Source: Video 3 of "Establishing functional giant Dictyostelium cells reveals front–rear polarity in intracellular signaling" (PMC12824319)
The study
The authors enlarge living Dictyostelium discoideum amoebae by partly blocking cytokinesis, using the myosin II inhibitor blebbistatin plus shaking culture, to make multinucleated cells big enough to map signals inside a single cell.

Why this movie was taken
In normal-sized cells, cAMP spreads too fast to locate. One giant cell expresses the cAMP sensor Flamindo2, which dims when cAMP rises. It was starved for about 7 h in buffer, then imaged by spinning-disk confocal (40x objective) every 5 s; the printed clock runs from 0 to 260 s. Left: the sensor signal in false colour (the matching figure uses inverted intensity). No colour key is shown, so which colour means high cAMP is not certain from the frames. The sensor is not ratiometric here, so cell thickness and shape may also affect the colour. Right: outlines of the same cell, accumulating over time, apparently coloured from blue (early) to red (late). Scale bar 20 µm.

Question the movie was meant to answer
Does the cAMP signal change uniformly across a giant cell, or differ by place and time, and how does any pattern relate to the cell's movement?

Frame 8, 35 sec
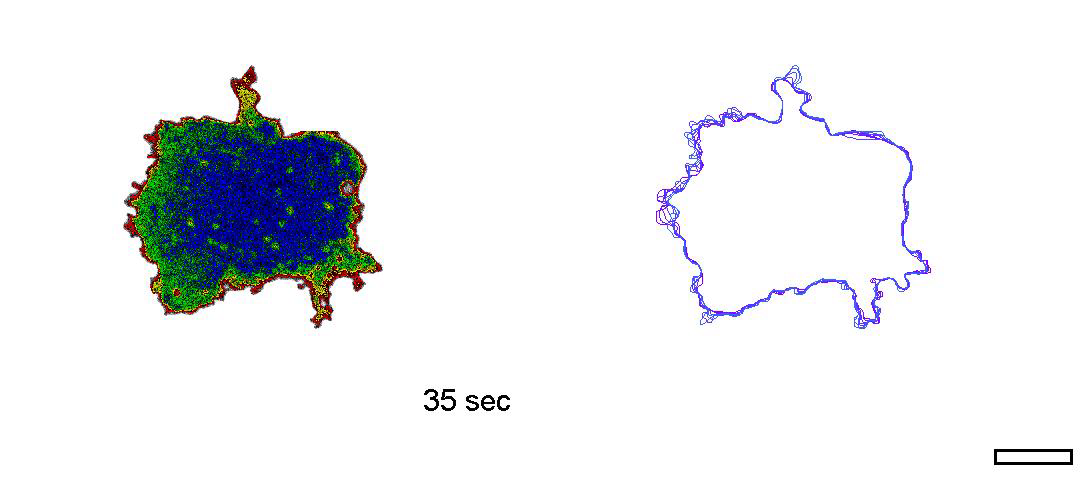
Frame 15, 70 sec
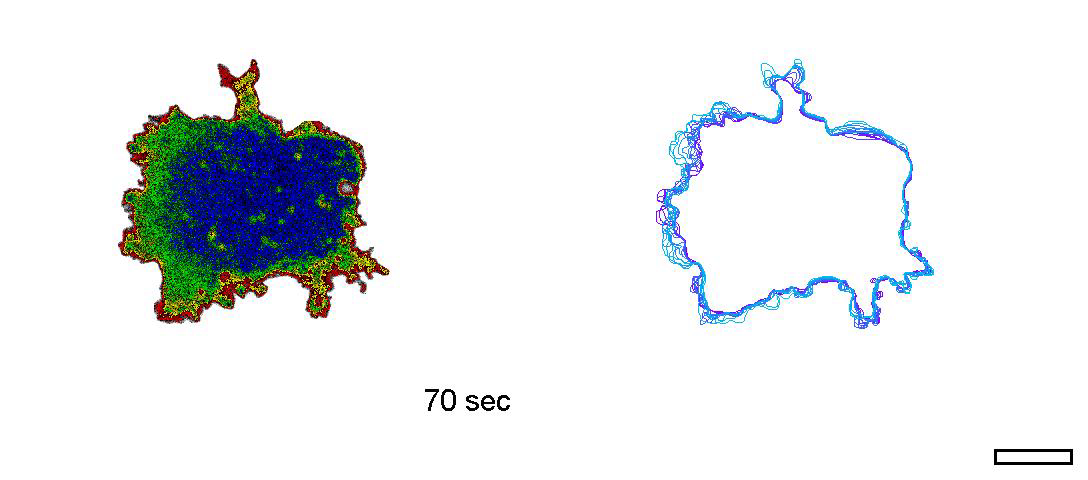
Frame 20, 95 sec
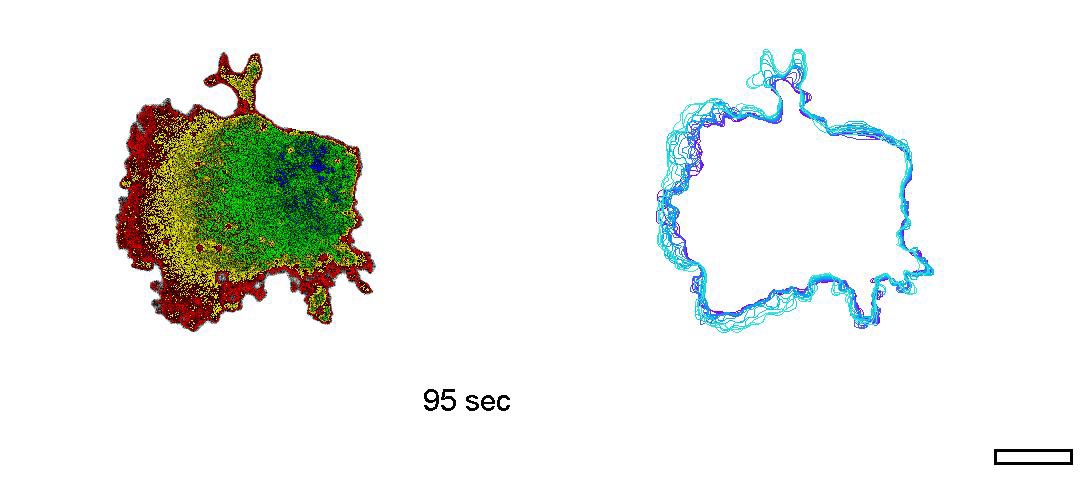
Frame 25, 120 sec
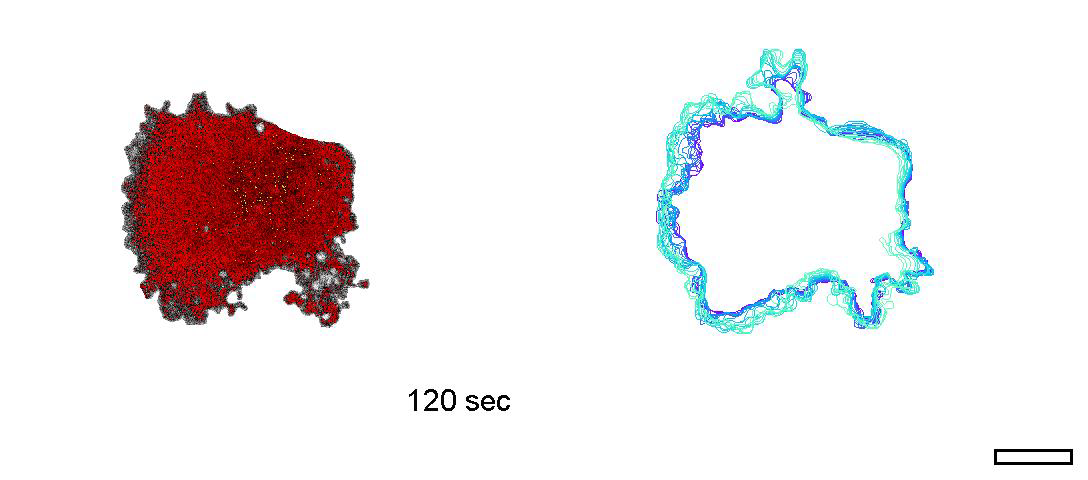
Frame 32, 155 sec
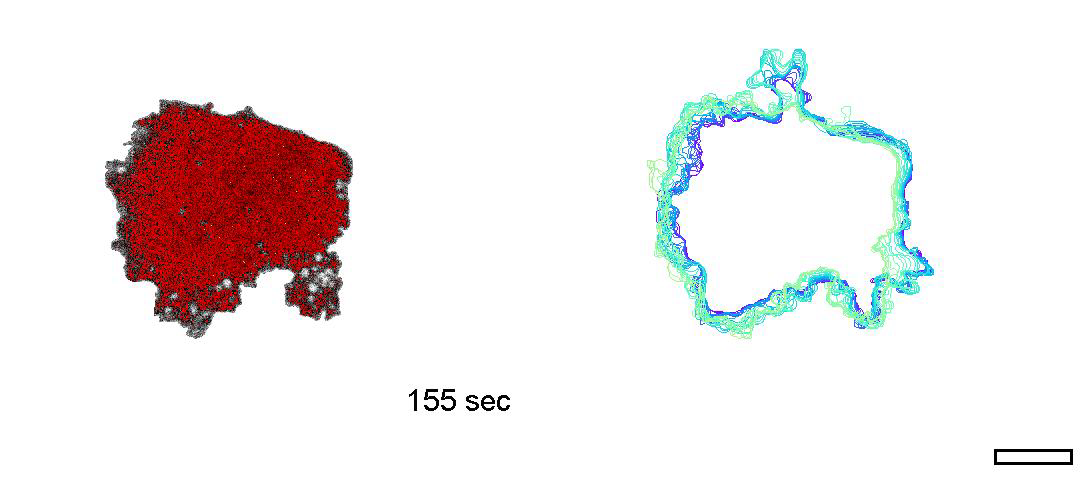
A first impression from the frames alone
Internal cAMP rises as a directional sweep inside one cell. Frames: Flamindo2 dims at the flank from about 75 s and the far side joins by 115-120 s. Half-dimming crosses roughly 40 µm in 10-15 s while the interior and far edge barely change shape. Knowledge: a freely diffusing small molecule should cross this cell in seconds, and in normal-sized cells such a difference would be unresolvable. Inference: cAMP mobility is effectively slowed, or synthesis is switched on progressively by an outside wave or by a self-propagating activation. The crossing speed overlaps that of extracellular waves, so this movie cannot separate these options.

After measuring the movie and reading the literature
CAMP rises front to rear in giant cell
In one giant amoeba the internal cAMP signal rises first at the edge that becomes the front and reaches the other side about 10-16 seconds later, a real sweep that the source paper already reports and measures.

Tests that could not be run come first: no movie shows outside cAMP, uncaging or a cyclase mutant, so the cause of the sweep is untested. One measurement also went against the simple story: in the pipette movie the rise starts on the side away from the needle and runs the way the cell moves.

What is seen is clear. In the one cell of this movie cAMP starts to rise at about 74 s on the flank that becomes the front and at about 90 s on the far side; the half-rise moves from 85 to 102 s. Plane fits give 2.5-2.7 um/s. Interior pixels of equal baseline and plateau keep the order, 92 to 102 s, so thickness is a poor explanation. The outline moves little except at the lower right, up to 8 um.

It repeats in 4 of 4 close-up movies, but these are two further cells. Videos 4-6 are one cell over three pulses, at 2.5-3.0 um/s and front-first each time. Video 8 gives 2.0 um/s and is not front-first. An ordered rise is thus seen in 5 of 5 pulses from 3 cells; front-first in 4 of 5 pulses, 2 of 3 cells. The fall has no common rule in my fits: weak in the main cell, not opposite to the rise in Videos 4-6, opposite in Video 8.

The paper has this already. Figs. 2 and 3 and Supplementary Fig. 3 plot this cell, and Table S2 lists 12.9-13.3 s over about 43 um. It also proposes slow diffusion and an excitability-like process.

The reader's claim that the speed overlaps outside waves holds for published slug waves near 200 um/min (PMC6478855) but not for the paper's Video 1, about 6.8 um/s in a different field. My one-dimensional bounds, with assumed kinetics, need a front source with D near 64-136 um2/s; at 300 or more the lag is too short, and a passing source is largely blurred at high D unless cAMP is lost fast.

A caution remains: the paper's diffusion values equal distance squared over twice the delay in 3 of 3 centroid rows, so they restate the delay; PMC4872880 warns against such conversion. Slow cAMP, moving synthesis and loss stay unseparated. Real, and already reported: low score.

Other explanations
(1) Outside wave alone sets the speed: about 20%. For: published slug waves near 200 um/min, or 3.3 um/s (PMC6478855), match 2.0-3.0 um/s. Against: the between-cell wave in the paper's Video 1 has median 6.2 px/s, about 6.8 um/s by the 91 px = 100 um bar (225 overlapping block estimates, 5 s lag steps, 1 movie); and in my models a 3 um/s passing source is blurred to 0-5 s lag at D of 136 or more unless loss is fast. Different field, so not excluded. (2) Slowed mobility alone (paper: buffering, compartments): about 10%. (3) Self-propagating activation alone (paper: 'excitability-like'): about 5%; nothing here tests it. (4) Thickness, focus, sensor redistribution, bleaching or display: under 5%; equal-baseline pixels keep the order, the signal recovers at 210-235 s, and the RFP-fused sensor repeats it. Sensor saturation probably alters the timing but does not create the order by itself.

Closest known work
PMC12824319 (source, opened): same cell, same sweep, same speed, and slow diffusion and excitability as causes; nothing of the observation is left as new. PMC6478855 (passages opened): cAMP waves between cells in slugs at about 200 um/min; not within one cell. PMC4872880 (passages opened): cAMP diffuses at 32 um2/s in adult heart cells, and velocity does not convert simply to diffusivity; different cell, imposed gradient. PMC6345914 (opened): no wave speed in the passages returned. PMC8942472 (listing only): cortical waves in electrofused giants.

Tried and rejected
Videos 4-6 as three independent cells: rejected, one cell. Front-first as a rule: rejected, Video 8 goes against it. Rear-first fall as a rule: main fit too weak; in Videos 4-6 the fall runs at 47, 30, 22 deg, within 30-80 deg of the rise rather than opposite it; Video 8 is opposite (rise -125, fall 56 deg). Bleaching and thickness. Match of the sweep to the Video 1 wave speed. The first diffusion model lacked loss and saturation and was redone.

